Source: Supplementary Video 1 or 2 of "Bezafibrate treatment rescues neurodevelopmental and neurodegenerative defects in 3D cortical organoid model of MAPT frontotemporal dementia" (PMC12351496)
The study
The authors grow 3D cortical organoids from human iPSCs, either control or an isogenic line carrying the intronic MAPT (tau) mutation IVS10+16, and compare their development, mitochondria, synapses and network activity. They also test the drug bezafibrate.

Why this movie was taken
It is one of two example recordings of spontaneous calcium activity in whole, living organoids at day 100 of differentiation, one probably control and one tau-mutant; which genotype this file shows is unsure. Organoids were loaded with the calcium dye Fluo-4 AM (shown in grey, brighter when calcium rises) and imaged by wide-field fluorescence with a 20x objective at room temperature. Single panel, no labels, clock or scale bar. Original recordings: 5 min at 4 Hz, fields stated as 260 x 260 µm; the file has only 60 frames, so its frame interval and any cropping are unknown.

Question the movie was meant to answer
Is there spontaneous calcium activity in the cells of this organoid, in which cells, how often, and how is it related in time between cells?

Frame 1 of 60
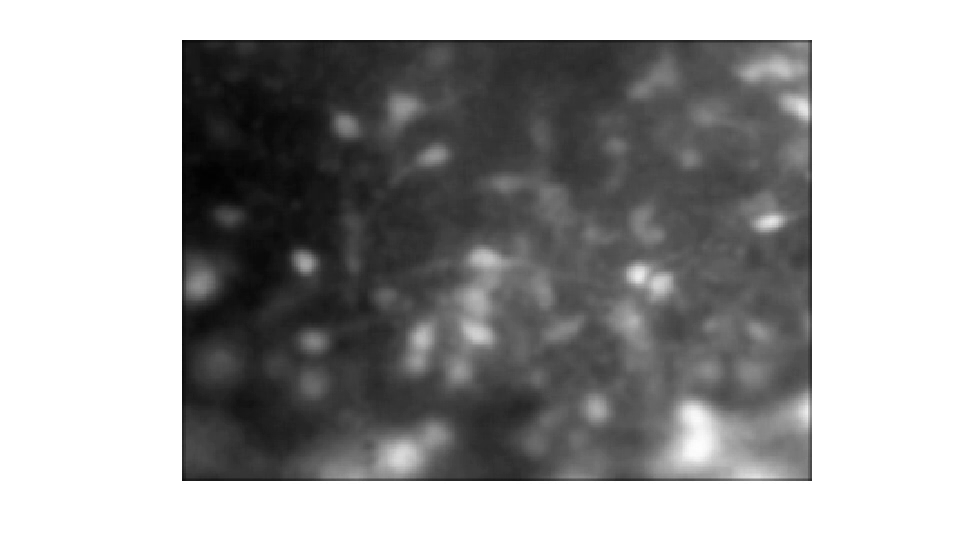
The organoid is a piece of living human cortical tissue grown from iPSCs. By day 100, such cultures usually hold a mix of excitatory neurons, remaining progenitors and early astroglia. Here Fluo-4, trapped inside cells once esterases cleave its AM group, reports cytosolic calcium. In neurons, action potentials open voltage-gated calcium channels and synaptic glutamate adds entry through NMDA receptors, so the soma brightens quickly and then dims over seconds as pumps, exchangers, ER and mitochondria clear the calcium. Glia and progenitors tend to give slower, store-driven rises. The IVS10+16 mutation raises exon 10 inclusion and so 4R tau, which could alter excitability, synapses or calcium buffering; the recording asks which cells fire, how often, and whether they fire together.

In this frame many compact, round or oval somata stand out against a hazy neuropil, and a few send out thin processes, as neurons do. A tightly apposed pair and a loose cluster of somata are bright, while neighbours are faint. That spread could reflect calcium level, dye loading or depth, since wide-field light mixes in out-of-focus cells. The very bright masses along one edge are probably dense or heavily loaded, possibly unhealthy, cells. One frame gives only a baseline: activity must appear as change within a cell.

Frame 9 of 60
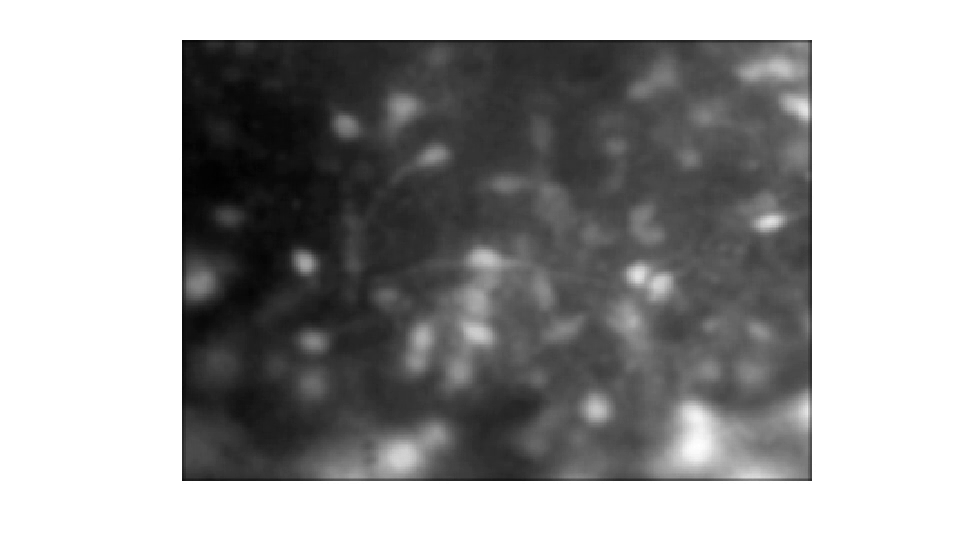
Several cells are already raising cytosolic calcium on their own, each at its own moment. The isolated round soma beside the very bright mass rises over frames 3-5, by about 15%, sags by frame 7 and lifts again at frame 8, so calcium is being resupplied in pulses rather than held. A diffuse deep soma at the tissue's outer edge is caught in mid-decay at frame 1, loses about a third of its signal by frame 6, then returns in a single frame at 7 and starts to fall again. A small elongated soma beyond the tight pair jumps at frame 5 and decays over the following frames, and a soma cut by the outer margin rises at frame 4.

An abrupt rise with a slower fall is what a burst of spikes gives, as voltage-gated channels let calcium in and pumps, exchangers and organelles then remove it; IP3-driven release in a glial cell or progenitor could look similar if each frame covers several seconds. The tissue does not shift and neighbours do not brighten, so these are calcium changes and not focus. They do not begin together. Within the tight pair, one soma is already dimming slowly while its partner holds.

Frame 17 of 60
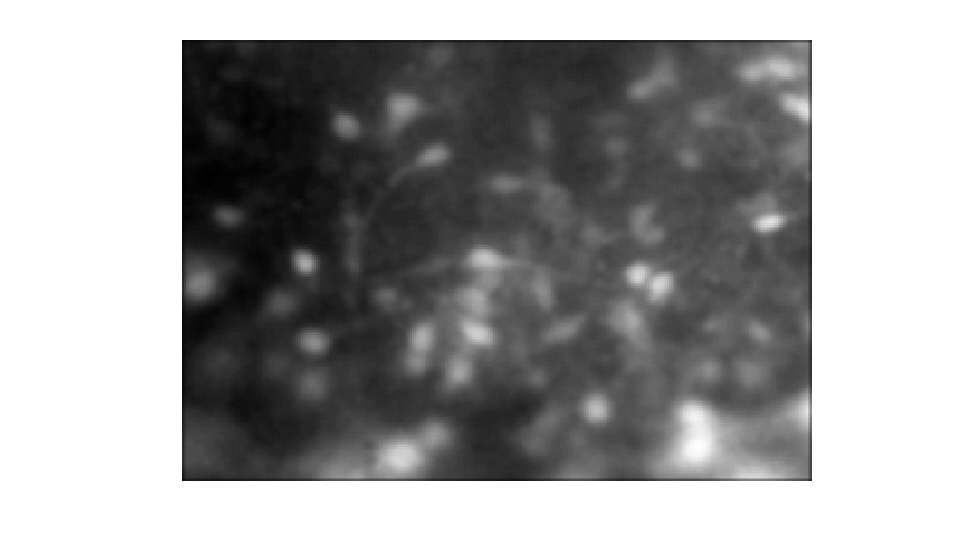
The deep soma between two bright neighbours joins in and fires twice: nearly invisible through frame 9, it almost doubles its signal by frame 11, decays at once until frame 15, then rises again at frame 16 before clearance is complete. The second rise starts from a raised level, so calcium from one event adds to what is left of the last. Its soft outline suggests it lies below the focal plane.

More cells take part. The outer-edge soma and the small elongated soma fire again at frames 13 and 14, the first cell at 14-15 after falling part of the way back, and a soma at the lower end of the central cluster and an upper-right soma each step up by about 10% at frames 14-15. A stretch of the process leaving the top of the cluster brightens at frame 10. Each rise takes a frame or two and each fall several. If the file keeps the original 4 Hz, those falls last one to two seconds, as expected of neuronal bursts; if it spans five minutes, they last tens of seconds and slow store release in glia or progenitors becomes as likely. Several onsets at 13-15 fall close together, but too few to call network firing.

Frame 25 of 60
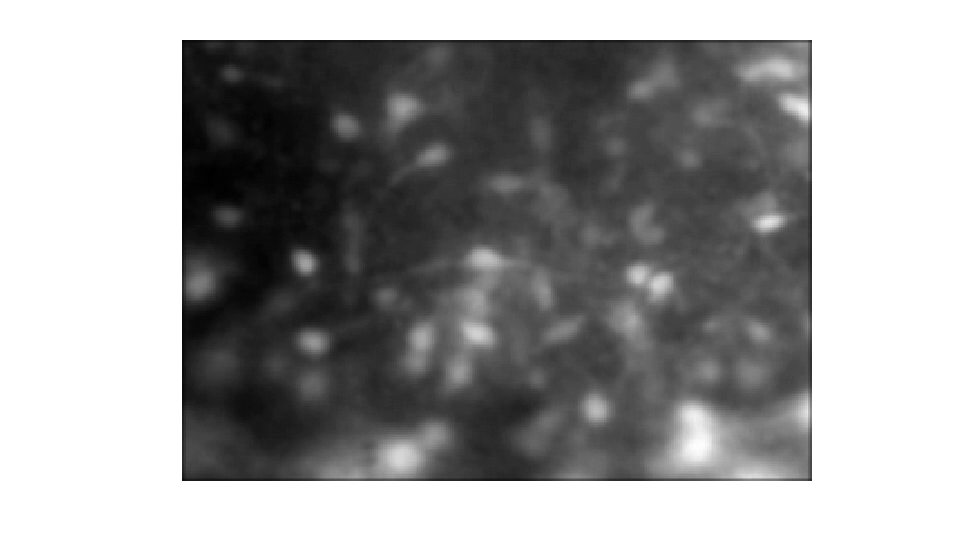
Another cell fires, and this one looks neuronal: at the dark outer corner, a small soma and the thin process beside it both rise at frame 22 from a flat baseline. The process peaks at frame 23 and is already falling when the soma peaks at 24. That fits spiking that opens voltage-gated channels along the neurite, where a high surface-to-volume ratio lets calcium rise and clear faster than in the soma. A calcium wave in a glial or progenitor process is less likely but possible.

Across the tissue, a bright upper-right soma steps up in the same frame, by about 8%, and then holds instead of decaying, so its calcium source stays on. One shared frame between two distant cells may be chance.

The deep soma between two neighbours is recovering, falling steadily from frame 17 to near baseline by frame 25. The first cell has also returned to its starting level by frames 23-24 and begins a new rise at 25, so its elevation was a train of transients, not a permanent shift. The outer-edge soma and the small elongated soma keep firing every four to six frames, with rises near frames 19-20 and 24. A second dim soma near the dark corner starts a slow climb at 22-23.

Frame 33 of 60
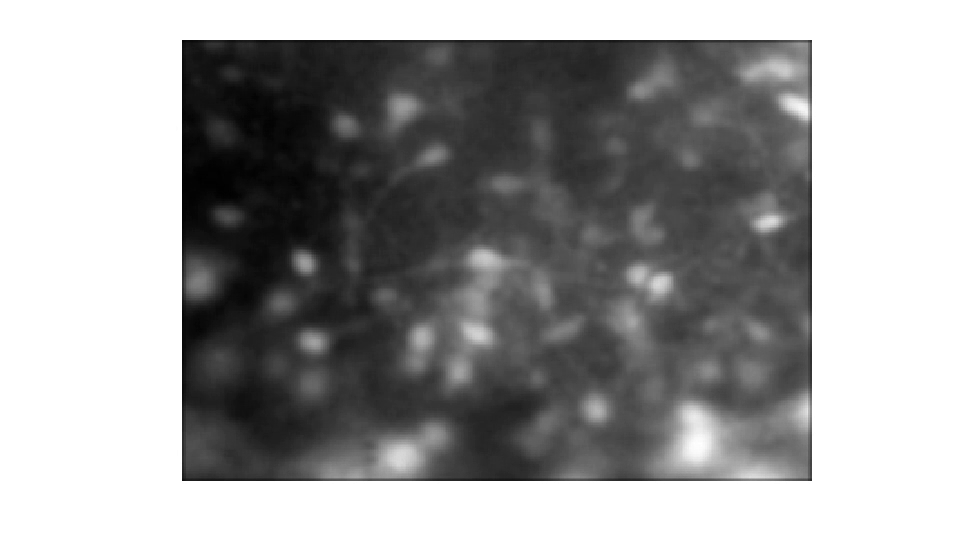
Two more cells near the dark side of the tissue fire strongly, and the deep soma fires again. A small soma near the far end of the upper neuron's curved neurite rises by about half at frame 26, peaks at 27 and decays back by about frame 36's approach. A thin process beside it brightens in the same frames, along the stretch where the upper neuron's neurite runs, while the upper neuron's own soma does not rise. The process therefore probably belongs to the small cell. Near the corner, the second dim soma goes from a slow climb to a jump at frame 27, doubling its starting signal, then falls quickly; a slow ramp before a fast rise would fit a neuron depolarising to threshold.

The deep soma between two neighbours is at baseline through frame 27, rises at 28, and rises again at 33 before it has recovered. Its events now come at uneven spacing, near frames 11, 16, 28 and 33, which argues against a regular store cycle and fits irregular bursts. The bright upper-right soma takes a second upward step at 28 and holds. The outer-edge soma fires at 26 and 31, while the corner soma and its process recover.

Onsets cluster loosely at 26-28, but most bright somata take no part, so activity is still not network-wide.

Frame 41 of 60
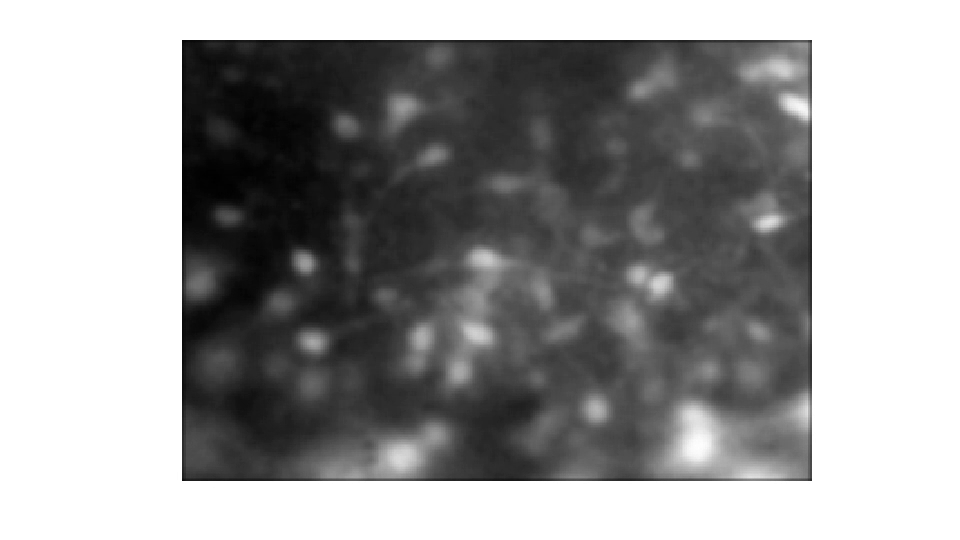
The interval opens with the loosest thing yet to a shared event: within frames 33-35, about eight separate sites begin to rise. At frame 34 an upper-right neuron and its long curved process brighten together, as do the small elongated soma, a spot on the process leaving the central cluster and a dim soma beside the very bright mass. At frame 35 the first cell fires again, a faint soma next to the elongated one rises, and a dim soma between the deep soma's lower neighbour and the central cluster jumps by over a third, then clears by about frame 41 to near a third of its peak rise. Soma and process rising in one frame point to electrical spread through a neuron.

These cells may share synaptic input. With so many cells firing independently, though, a grouping of this size can arise by chance, and each cell decays on its own course. It is at most a partial, weak coincidence.

The deep soma adds two more rises, at 36 and 38, each before the last has cleared, and then declines through frame 41. Its long elevation is therefore summed transients and not one sustained plateau. The outer-edge soma fires at 36-37 and 41. Most bright somata, including one member of the tight pair, stay level; the other member keeps dimming smoothly.

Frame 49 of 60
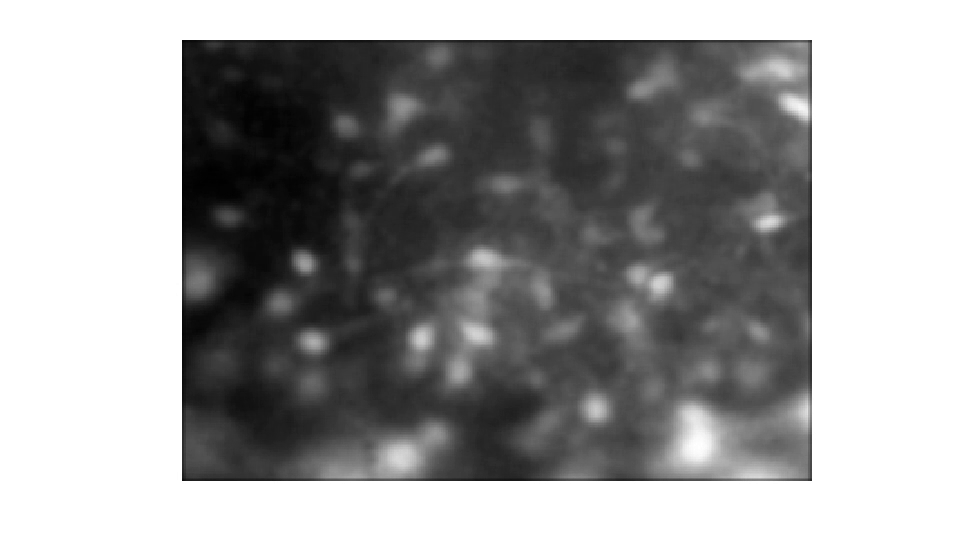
The deep soma starts its longest climb: calcium reaches a low point at frame 45, well above its original baseline, rises sharply at 46 and keeps building through frame 49. Its onsets, near frames 11, 16, 28, 33, 36, 38 and 46, have no fixed spacing, and the resting level between them has crept up, so entry or release is outpacing clearance more with each round. That fits irregular bursting with summation; a leaking or repeatedly released store in a glial cell or progenitor is also possible.

The small soma near the far end of the upper neuron's curved neurite fires a second time at frame 48, after fully recovering from its event at 26, and again the upper neuron's soma does not rise with it. One soma in the central cluster, flat until now, steps up by about 8% at frame 43 and continues upward in stages. The first cell fires at 44, the soma cut by the outer margin and the outer-edge soma at 45, and the spot on the cluster's process at 44.

Neighbours change too, but slowly: the lower bright soma beside the deep cell has brightened by more than a quarter since the start, a gradual calcium or dye drift without transients. Onsets stay scattered over the interval.

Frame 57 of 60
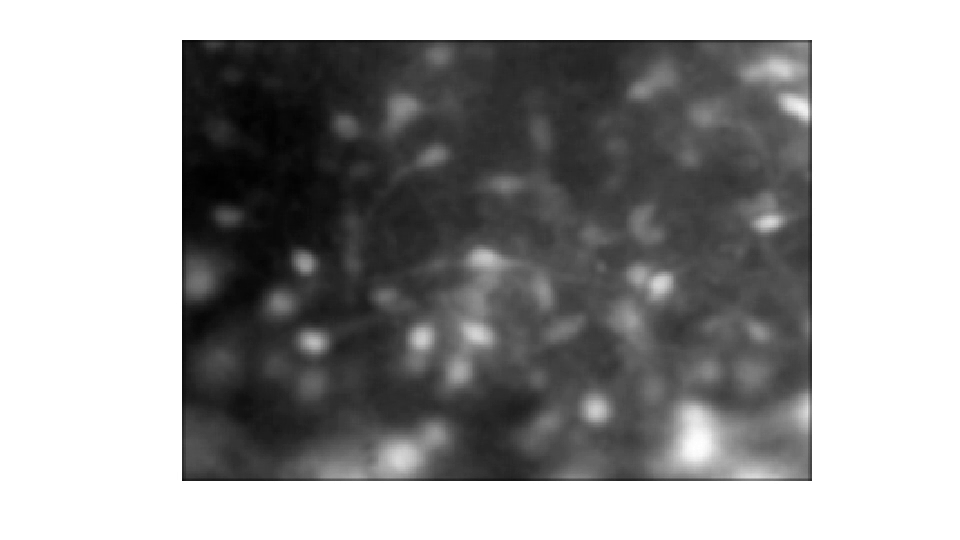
The small soma near the far end of the upper neuron's curved neurite clears its second calcium load with the same time course as its first, weaker by frame 52 and close to baseline by 56-57. A repeatable fast rise and slower fall suggests that each event is a similar burst met by the same pumps and ER uptake.

Other cells keep firing. The first cell builds to its highest level of the movie at frame 53, then drops and lifts again. The upper-right neuron rises at frame 53, and its curved process brightens in the same frame, so this is a soma-and-neurite calcium event and not a change of focus. The spot on the central cluster's process rises with it, as it did at 34, which may mean shared input, though two coincidences are few. The soma cut by the outer margin fires at 54, and the outer-edge soma at 51, 54 and 57. A small soma between the deep cell and the cluster, flat for the whole movie so far, begins to brighten at 56-57.

The deep soma climbs to a plateau at more than twice its original signal. Individual rises can no longer be told apart in it, so calcium supply now nearly matches clearance.

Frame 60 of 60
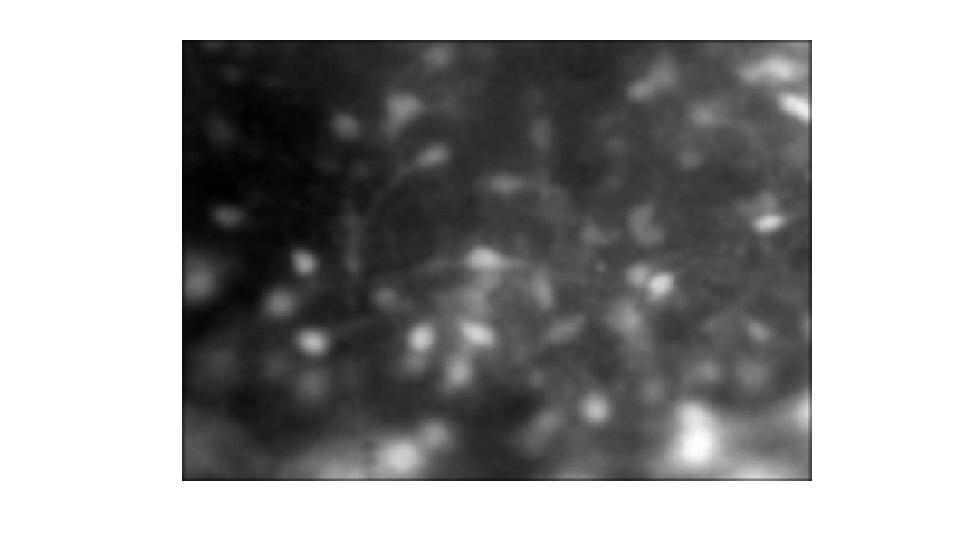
The last frames catch transients ending more than starting. The small soma that began to brighten at 56-57, between the deep cell and the central cluster, peaks at frame 58 about 15% above its long flat baseline and is already falling at 60. The outer-edge soma peaks at 58 and drops quickly, in the sawtooth it has kept up throughout, and the first cell falls steadily. The deep soma stays on its plateau with slight dimming, so its supply of calcium still roughly matches clearance.

Over the whole movie, about twenty sites show spontaneous calcium rises, many of them repeatedly. The outer-edge soma fires about twelve times, the first cell and the small elongated soma seven to nine times, the deep soma at least seven, while others fire once. Rises take one or two frames and falls several. Many bright somata show no transients; some hold level and others drift slowly, through dye loading, bleaching or resting calcium. Onsets group loosely around frames 33-35, but no event recruits the field. If the frames are 0.25 s apart these are typical neuronal kinetics; if 5 s, slow signalling in glia, progenitors or neurons. Without genotype or cell markers, nothing here can be attributed to tau.

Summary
Cells in this organoid raise cytosolic calcium through membrane channels or ER release, and pumps, exchangers and organelles bring it down; Fluo-4 reports the balance. About twenty sites are active over 60 frames. A diffuse soma at the outer edge fires about twelve times, every three to six frames, in a sawtooth. The first cell, beside the very bright mass, pulses seven or eight times and returns to its starting level at frames 23-24. A small elongated soma beyond the tight pair fires about nine times. The deep soma between two neighbours rises near frames 11, 16, 28, 33, 36, 38 and 46 and ends on a plateau at over twice its baseline. Single events include the dark-corner soma with its process (22), a second dim soma near it (27) and a dim soma beside the central cluster (35). A small soma near the upper neuron's curved neurite fires at 26 and 48. Other cells drift: one of the tight pair dims smoothly by about 28% from the start while its partner holds, and the deep cell's lower neighbour brightens by nearly 40%.

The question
Largely answered. Spontaneous calcium activity is present, at many sites and often repeated. Onsets are mostly staggered. About eight sites rise within frames 33-35, but with this many active cells such a grouping is only marginally more than chance would give, and nothing recruits the whole field. Some human cortical spheroids do show highly synchronised oscillations (PMC7581002), and dissociated organoid cultures move from mostly unsynchronised activity to network bursts as they mature (PMC6739638), so this tissue may be at an early stage of network formation. The companion recording, examined the same way, shows almost no events, only one or two marginal ones. Which file is tau-mutant is unknown, and one field from each cannot settle a genotype effect. True rates depend on the frame interval: the file lasts 15 s if 4 Hz frames are consecutive, or five minutes at 5 s per frame.

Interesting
Time course may identify the cells. Isolated transients rise in one or two frames and fall with a time constant of about 4-9 frames: one to two seconds at 4 Hz, as expected of neuronal bursts, or 20-45 s at 5 s per frame. Slow events would not exclude neurons, because striatal neurons in slices show calcium transients lasting tens of seconds (PMC3893197), while Fluo-4 AM loads glia preferentially in slices (PMC11727817). The shapes are sure, the seconds are not. A time-stamped recording with tetrodotoxin, followed by cell-type staining, would decide.

The deep soma accumulates calcium: each rise begins before the last has cleared, and its floor creeps up. Frequent bursting, or slow extrusion and mitochondrial uptake, could cause this. The build-up is sure, its cause a guess. Mitochondrial calcium imaging and SERCA block would separate these.

An upper-right neuron and its curved process brighten together at frames 34 and 53, and a spot on the central cluster's process rises in both frames. Shared synaptic input is possible, but two coincidences are weak evidence. Longer recordings with glutamate receptor blockers would test it.

